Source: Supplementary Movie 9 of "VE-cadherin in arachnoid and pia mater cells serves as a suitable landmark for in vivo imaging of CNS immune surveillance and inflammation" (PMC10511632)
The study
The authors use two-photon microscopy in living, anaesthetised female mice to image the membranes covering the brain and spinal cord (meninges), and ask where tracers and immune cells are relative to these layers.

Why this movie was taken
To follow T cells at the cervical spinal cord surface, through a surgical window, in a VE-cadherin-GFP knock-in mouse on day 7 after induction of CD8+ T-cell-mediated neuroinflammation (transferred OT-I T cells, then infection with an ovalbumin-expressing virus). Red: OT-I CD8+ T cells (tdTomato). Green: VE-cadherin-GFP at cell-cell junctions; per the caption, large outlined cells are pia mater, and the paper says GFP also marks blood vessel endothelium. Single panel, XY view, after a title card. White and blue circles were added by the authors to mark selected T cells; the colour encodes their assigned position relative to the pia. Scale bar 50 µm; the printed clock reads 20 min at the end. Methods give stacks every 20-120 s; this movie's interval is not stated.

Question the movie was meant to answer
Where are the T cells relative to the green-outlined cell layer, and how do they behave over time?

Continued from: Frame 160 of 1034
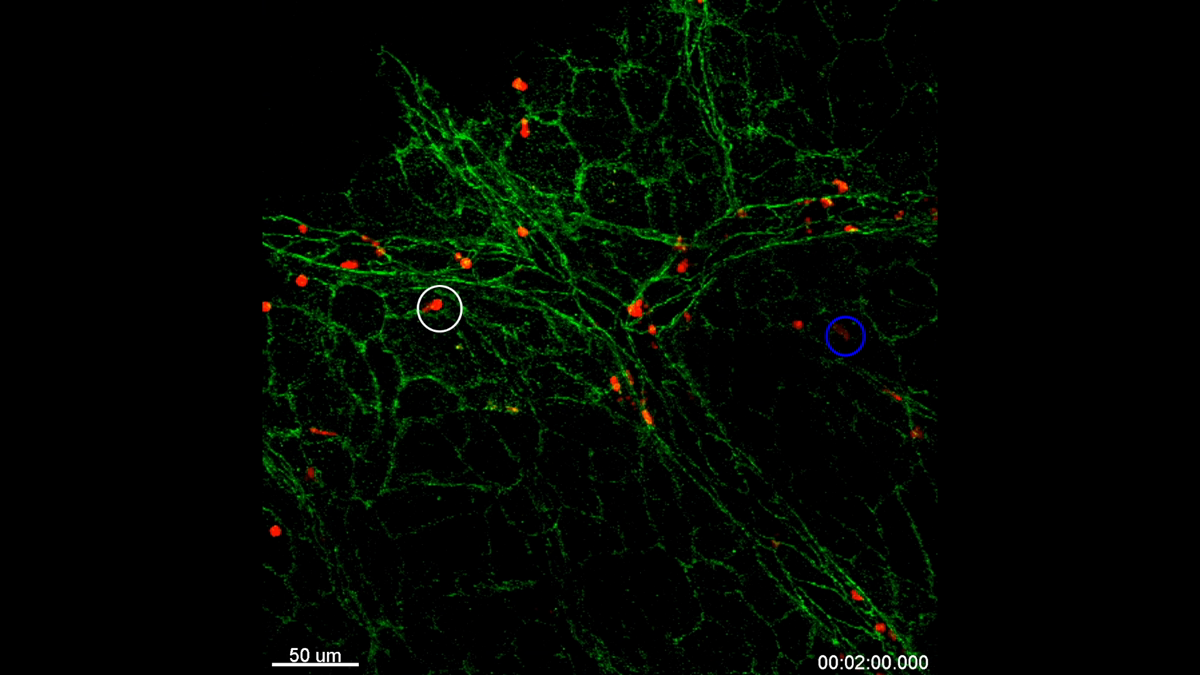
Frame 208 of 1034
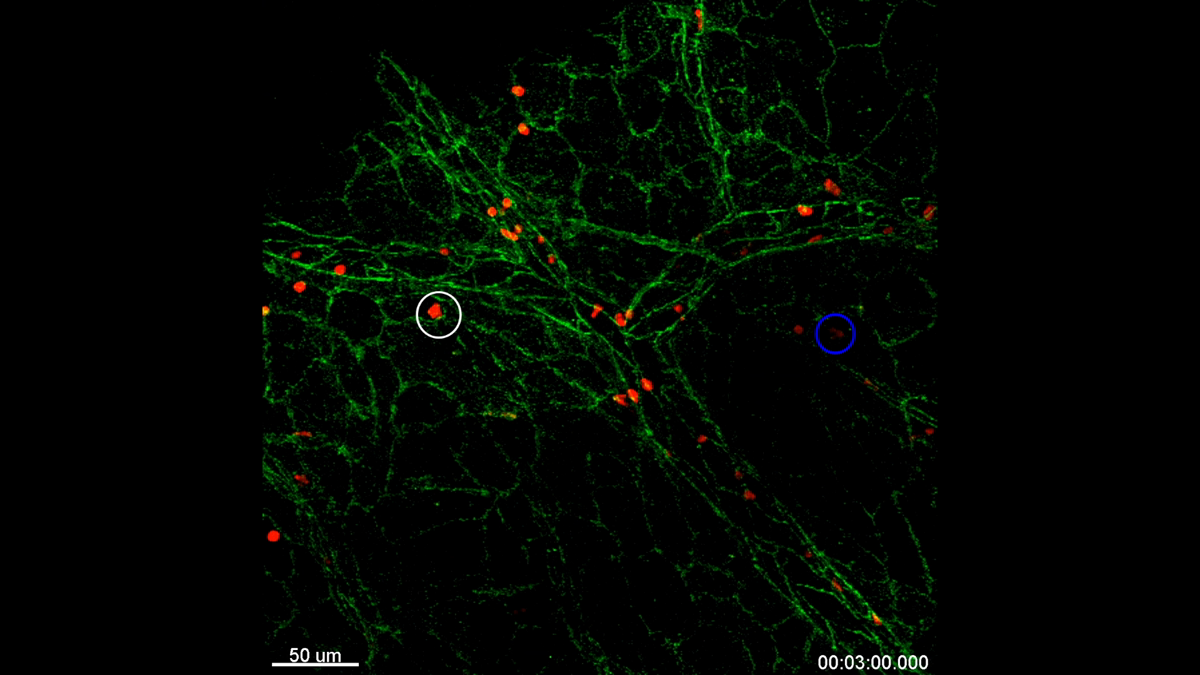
The OT-I cells associated with vessels are probably turning over quickly. Between 2:30 and 3:00, the one or two cells on the upper diagonal vessel give way to a loose group of about six, spread along its axis, although its endothelial mesh stays in view throughout. Several cells also appear down the lower diagonal vessel, while the left limb loses some. Some newcomers lie 15–30 µm from the nearest earlier cell, farther than T cells usually crawl through tissue in 30 seconds. Arrival in blood, rolling or fast crawling inside the vessel would fit. A small depth shift could still reveal hidden cells, but the persistent junctions restore some weight to the real rearrangement I had discounted.

T cells outside the vessels mostly hold position and reshape. The white-circled cell keeps its process at 2:30, then is compact by 3:00, consistent with retraction by an anchored cell. The lower cell of the upper pair also rounds up. The blue-circled cell stays faint, shifting about 4 µm with an uncertain outline. No pial crossing is shown.

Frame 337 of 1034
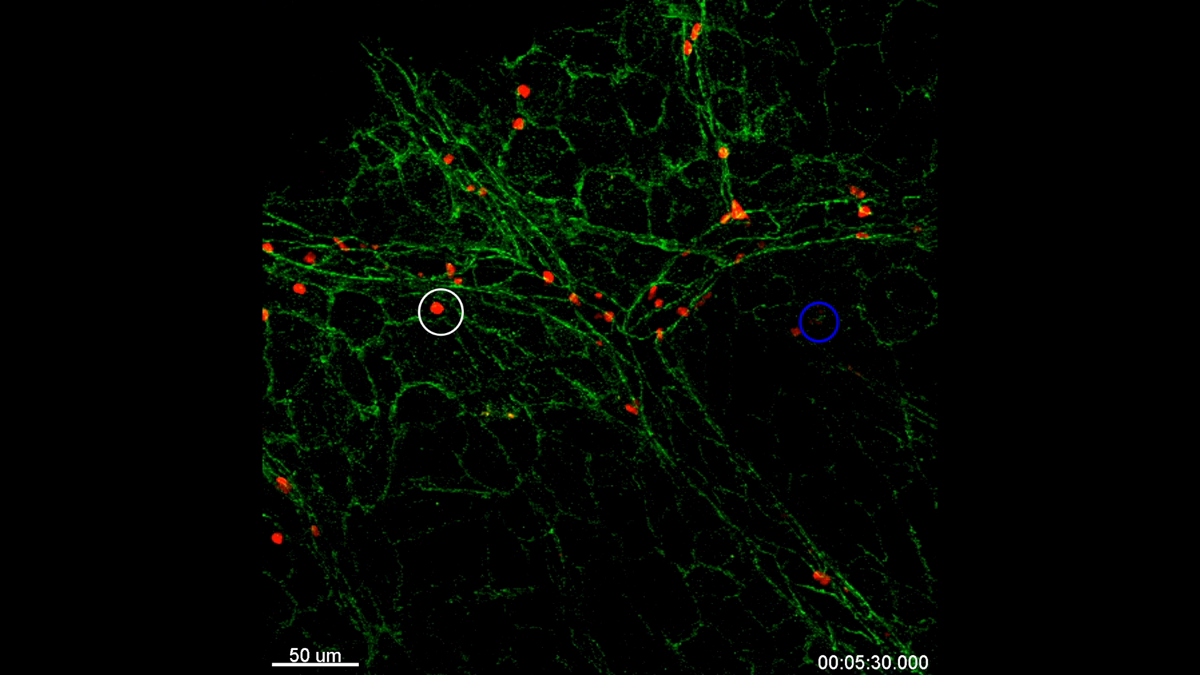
The OT-I cells crawl along the vessels, and their groups form and break up as they do so: the endothelial junctions stay largely in view from 3:00 to 5:30 while the T cells rearrange. In the right limb, one T cell advances about 30 µm along the upper border from 3:00 to 5:00 and another about 45 µm along the lower border by 5:30, both toward the vertical vessel and the branch, at roughly 15–18 µm/min. Such steady paths beside the endothelium fit crawling on or next to its wall; T cells inside inflamed cervical cord vessels were reported to crawl at 8–15 µm/min [PMC5387098], whereas blood would carry them much faster.

The group on the upper diagonal vessel disperses by 3:30, as a new one gathers where the upper vertical vessel meets the right limb. That group persists for about two minutes, first strung along the wall, then compact and angular at the corner. Slow flow at confluences could favour holding there; flow and wall side are not resolved here.

Away from vessels, movement is slower. The white-circled cell holds its place, rounded, probably anchored. The upper pair shift about 6 µm relative to each other. The faint blue-circled cell's marked position approaches its neighbour by roughly 7 µm, suggesting slow crawling, though its outline is too weak to be sure. No pial crossing is shown.

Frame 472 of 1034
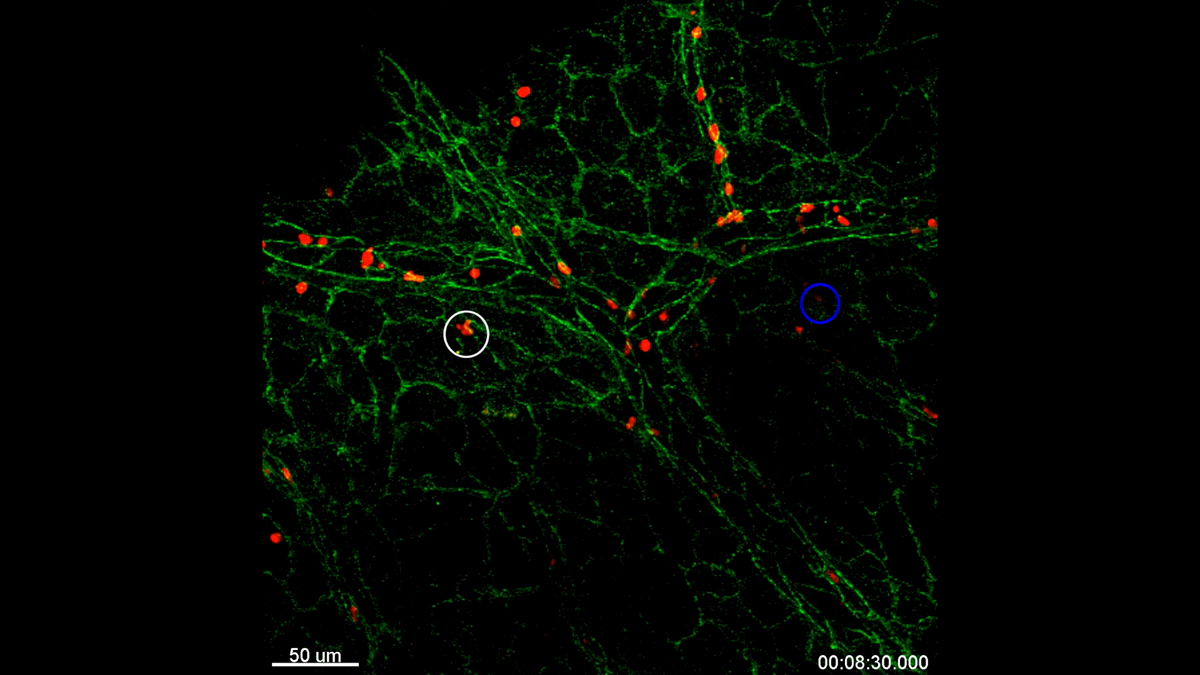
The white-circled T cell is crawling over the pial mesh: it stays compact near its starting place until about 6:30, then becomes lobed, extends short processes and moves roughly 18 µm by 8:30, away from the left vessel limb. The upper pair and surrounding junctions barely move, so this is not cord motion, and it corrects my reading of this cell as anchored. About 9 µm/min fits actin-driven, amoeboid migration, probably with weak or transient adhesion, although its depth relative to the pia remains unresolved.

In the upper vertical vessel, the T cells gathered at the corner move off up the vessel: they form a compact streak about 30 µm long by 7:00, whose body has climbed about 40 µm by 8:00 before it separates into a string. It was therefore probably several cells in single file. Over the same minutes another T cell crawls down the vessel toward them, about 28 µm by 8:30. Blood flowing one way would not carry cells in opposite directions along one vessel, so this favours active crawling on or beside the wall; in cervical cord vessels T cells have been seen crawling both with and against flow [PMC5387098]. Around the branch point, T cells accumulate by 7:30 and then spread out, as expected of brief adhesion.

The faint blue-circled cell's marked position drifts about 10 µm toward the right limb, moving away from its neighbour, which stays put. No pial crossing is shown.

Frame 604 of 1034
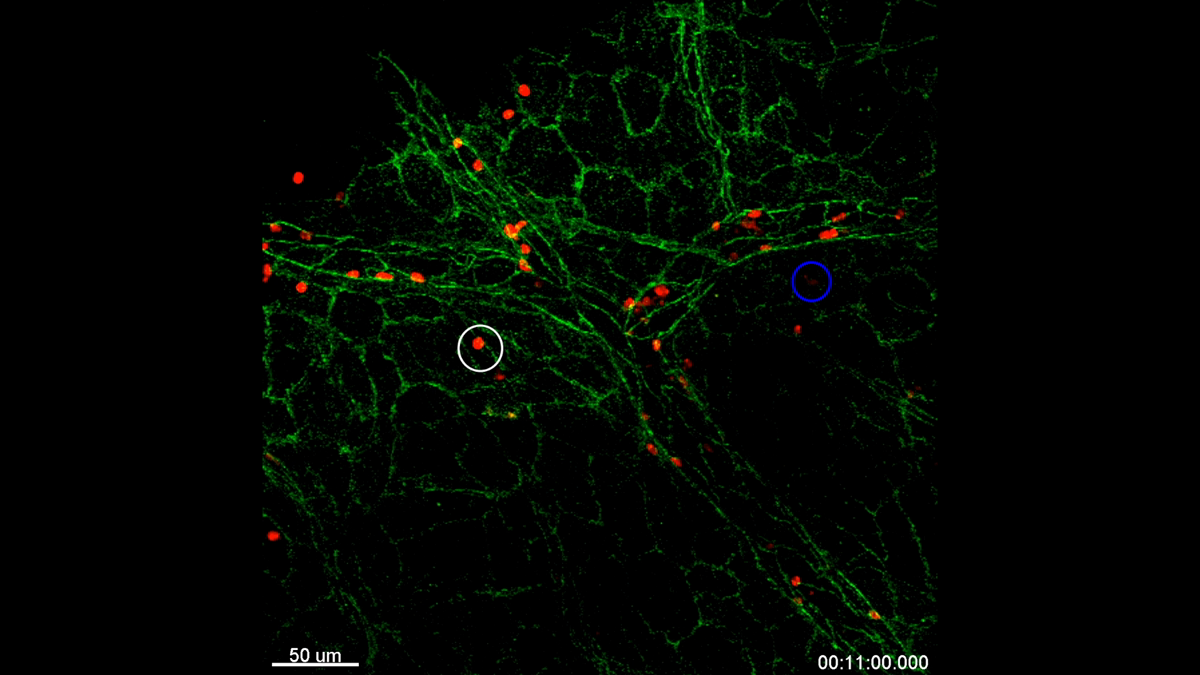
The white-circled T cell switches from crawling to probing in place. It moves roughly another 11 µm between 8:30 and 9:30, then nearly stops, spreads several thin arms at 10:00 and retracts into a round body by 10:30. Nearby tissue stays almost still, so this is the cell's own actin-driven activity. It may be sampling its surroundings before choosing a new direction; antigen contact or local confinement would also fit a pause.

In the upper vertical vessel, the T cell crawling down reaches the climbing group by about 9:30. One elongated body remains near that place from 9:00 to 10:00, though which cell it is becomes uncertain, and it is gone at 10:30 while the endothelial junctions stay visible, as expected of temporary adhesion followed by release. In the lower diagonal vessel, another T cell crawls along the left border toward the branch point, about 27 µm from 9:00 to 11:00. The corner group meanwhile spreads along the right limb, and new groups form at the left limb's junction with the diagonal vessel and at the branch point, suggesting redistribution along vessels.

The faint blue-circled cell's marked position drifts about 11 µm toward the right limb and away from its nearly stationary neighbour, supporting slow migration. No pial crossing is shown.

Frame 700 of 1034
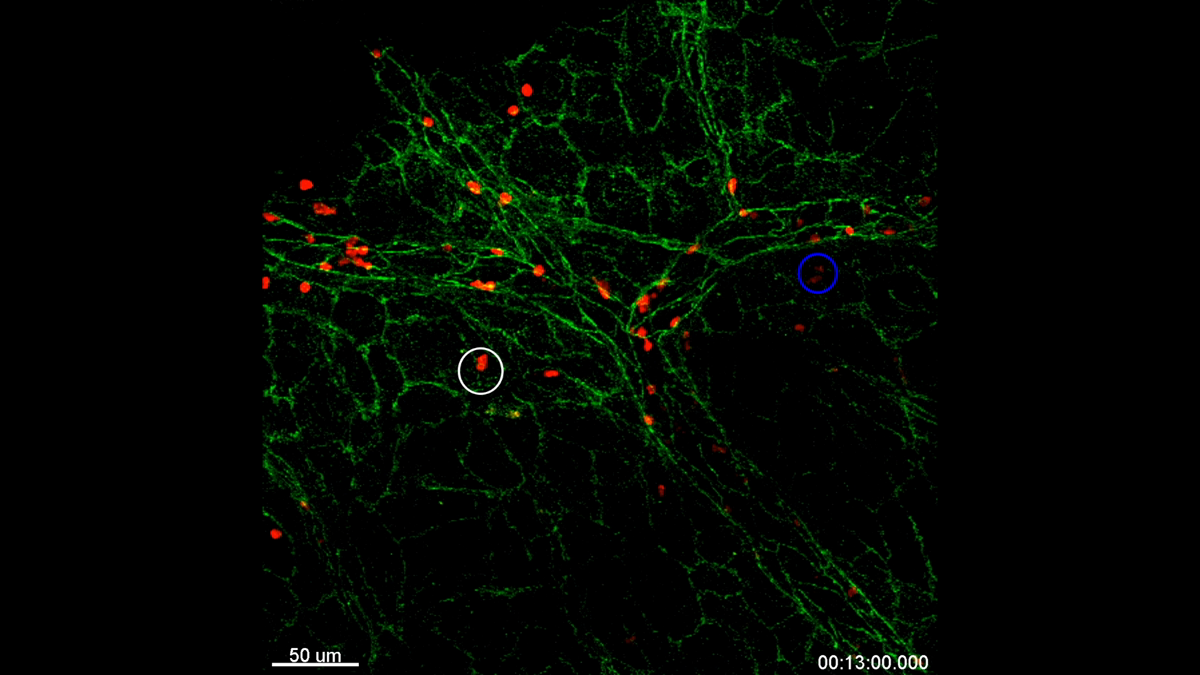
The white-circled T cell ends its pause and crawls again: it stays round until 11:30, elongates by 12:00, and covers about 11 µm by 13:00, roughly half of that in the last 30 seconds. It again heads away from the left vessel limb, so the earlier probing may not have been a search for a new direction. A fainter neighbour travels faster, about 28 µm in two minutes, elongated along its path. The upper pair and pial junctions barely move, so this is probably amoeboid crawling.

A T cell at the left border of the lower diagonal vessel parts from that border at about 11:30 and crawls roughly 20 µm over the adjoining pial area by 13:00, while a second cell keeps to the border and crawls the other way, toward the branch point, at about 15 µm/min. The first could have come out of the vessel, but it may have lain outside the wall beforehand; this view cannot show passage through the endothelium.

In the left limb, one T cell follows the lower border almost straight for about 37 µm from 11:00 to 13:00 (about 18 µm/min), while five or six others bunch together by 12:30 and remain clustered, so crawling and holding coexist in one vessel. An elongated T cell near the right-limb corner probably crawls up the vertical vessel, about 14 µm from 12:00.

The blue-circled cell stays faint, with a net drift of only about 4 µm. No pial crossing is shown.

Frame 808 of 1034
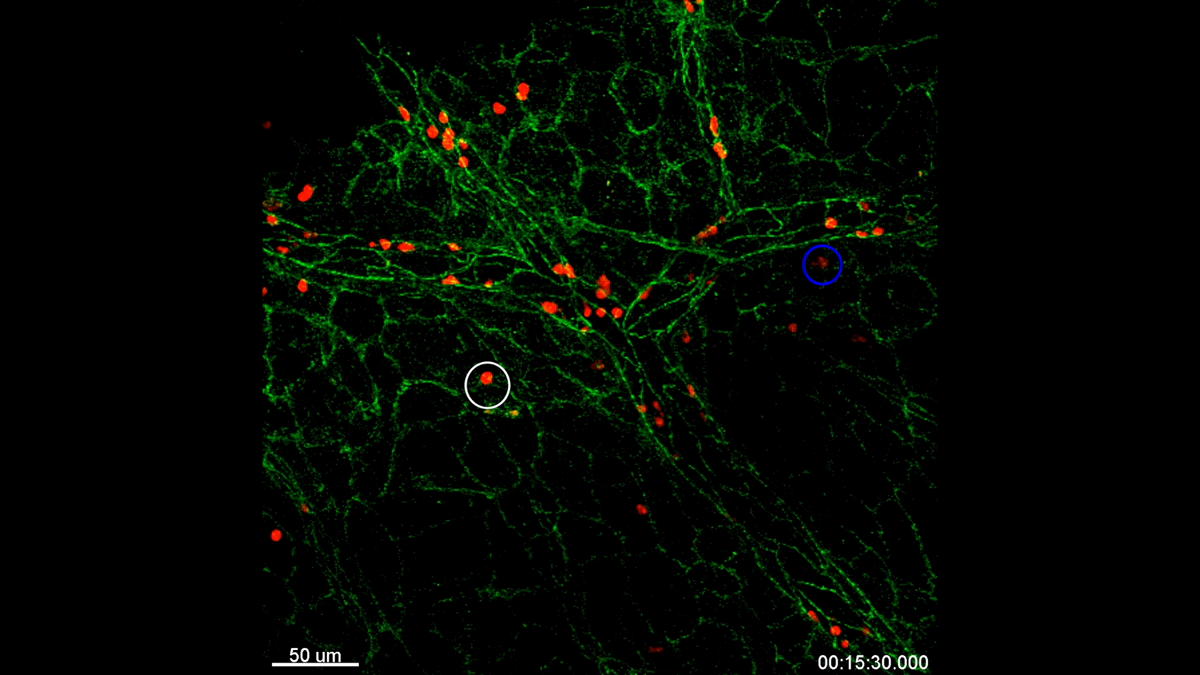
The white-circled T cell repeats its earlier crawl-and-pause cycle: it moves about 9 µm away from the left vessel limb by 14:00, then stays almost in place while extending short arms, and rounds up by 15:30. The recurrence, against nearly still pial junctions, favours intermittent amoeboid motility over lasting capture at one site. Its neighbour probably continues about 28 µm toward the diagonal vessel but grows faint, consistent with a change of depth.

In the upper vertical vessel, one elongated T cell can be followed about 28 µm from the corner between 13:00 and 15:00, roughly 14 µm/min. This steady path along visible endothelium supports crawling on or beside its wall; free transport in flowing blood would normally be much faster. The left-limb bunch spreads out by 14:30, while groups form just before the branch point and, by 15:30, on the upper diagonal vessel, suggesting that holding sites are temporary.

The blue-circled cell remains faint and drifts about 8 µm. No pial crossing is shown.

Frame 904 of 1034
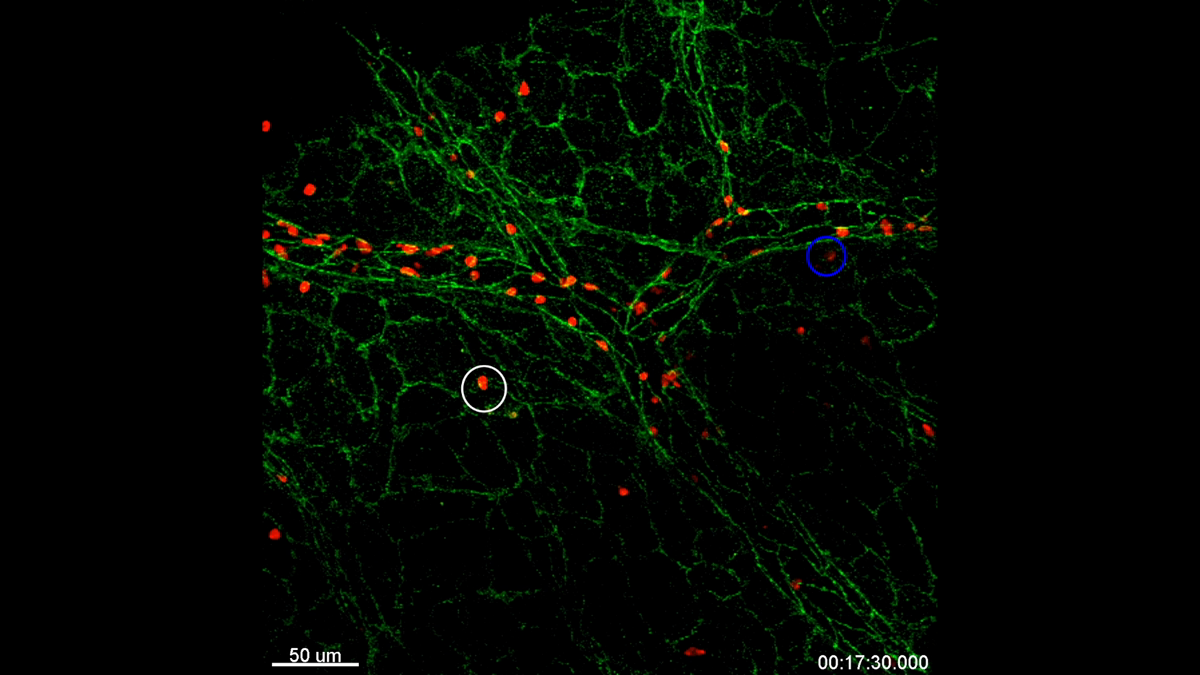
The OT-I cells shift their main holding site along the vessels. The groups on the upper diagonal vessel and at the branch point thin out by 16:30, while the left limb gathers T cells first at its outer end and then along its length, roughly doubling the area they occupy by 17:30. Many lie elongated along its upper border, as expected of adhesion and crawling on or beside endothelium. One T cell instead keeps crawling, covering about 37 µm from 15:30 to 17:30 past the branch point, so the holding is not shared by all. Stable junctions make a depth change an insufficient explanation, though the cells' source and wall side are unresolved. Just below the branch point, an irregular cluster persists from 16:30 to 17:30, probably several T cells briefly held together.

The white-circled cell remains compact and drifts only 3–4 µm, making this its longest pause so far; adhesion, confinement or antigen contact could explain it. Another T cell, left of the lower diagonal vessel, crawls about 15 µm away from it. The blue-circled cell moves about 7 µm toward the right limb, whereas its neighbour only wobbles about a fixed point and the nearby junctions hold still, so this slow migration is probably the cell's own. No pial crossing is shown.

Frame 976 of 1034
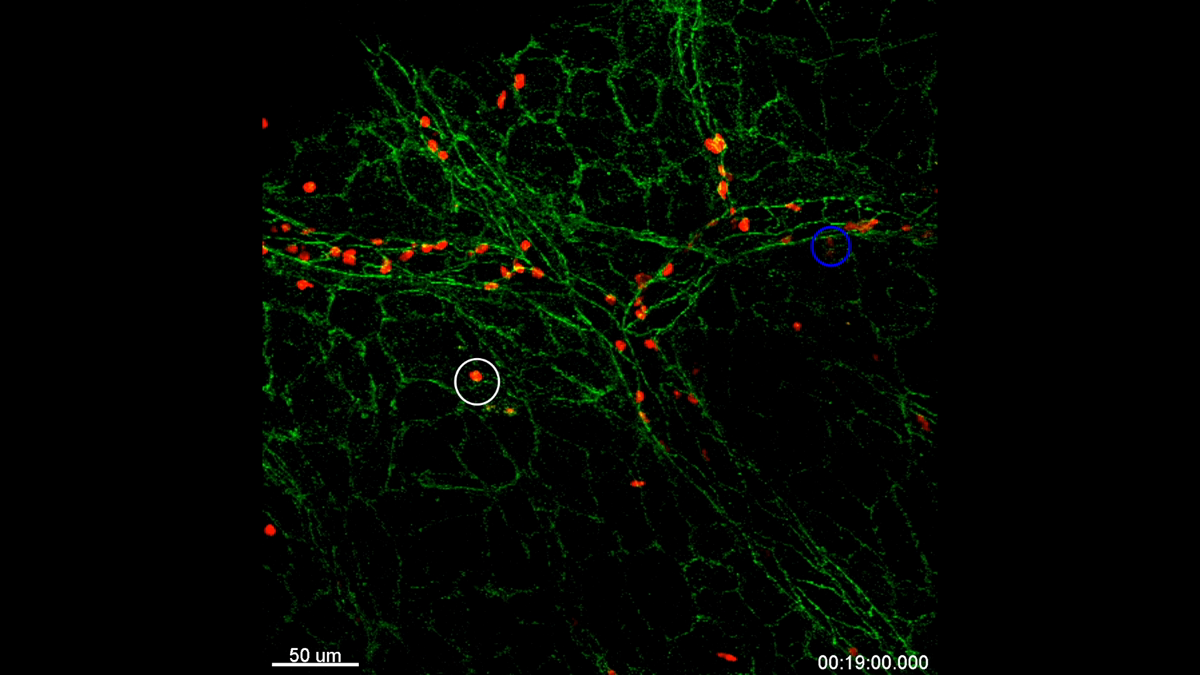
The OT-I cells continue brief holding along vessels while others crawl outside them. The left limb thins through 18:30, as T cells bunch where it meets the diagonal vessel, then refills by 19:00 as the bunch loosens. The irregular cluster below the branch point separates into distinct bodies by 18:30, supporting several cells held together. T cells at the right-limb corner elongate, and by 19:00 a string and a larger clump occupy the vertical vessel, probably including corner cells that crawled up.

Outside the vessels, an elongated T cell far below the branch point advances steadily by about 20 µm (roughly 13 µm/min). The lower cell of the upper pair stretches and closes about 6–7 µm on its partner, as in renewed motility. The white-circled cell extends a short arm at 18:30 and rounds up with only about 3 µm displacement, lengthening its pause. The blue-circled cell becomes clearer and lobed by 18:30, when it lies just outside the lower border of the right limb, then nearly vanishes, probably through a depth change. Its slow course has brought it beside a vessel, but its distance from that vessel in depth is unknown. No pial crossing is shown.

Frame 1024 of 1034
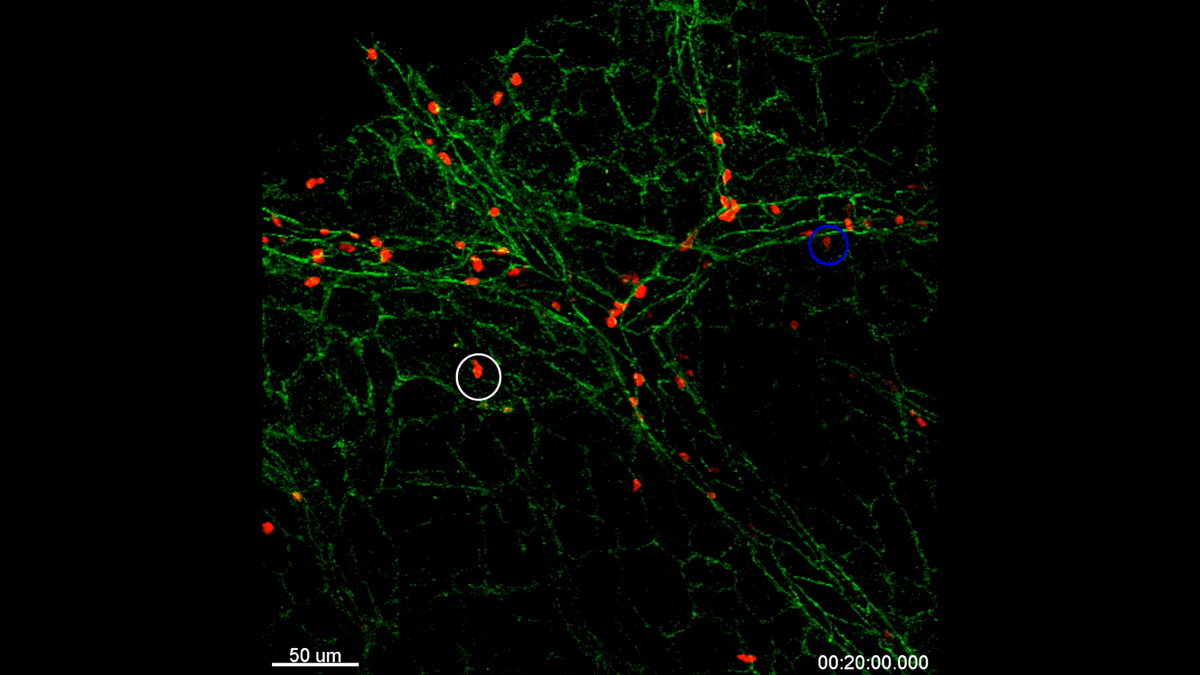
The OT-I cells end the movie as they began, redistributing along vessels while fewer cells crawl over the pial mesh. In the vertical vessel, the clump and string are replaced by an elongated mass lower down at 19:30, then a compact cluster at the right-limb corner by 20:00. This weakens my suggestion that corner cells had crawled up to form that clump; cells may be descending to hold at the confluence, although identities are uncertain. At the branch point, T cells gather into a short chain, consistent with brief adhesion.

Outside the vessels, the elongated cell far below the branch point advances about another 12 µm, keeping its steady pace. The white-circled cell stretches by 20:00 but scarcely moves relative to the pia, perhaps repolarising. The blue-circled cell reappears in the same place beside the lower border of the right limb, supporting a depth change over loss; it may have paused there.

Pial and endothelial junctions persist throughout. No crossing is shown; which side of the pia each T cell occupies must rest on the z-stacks.

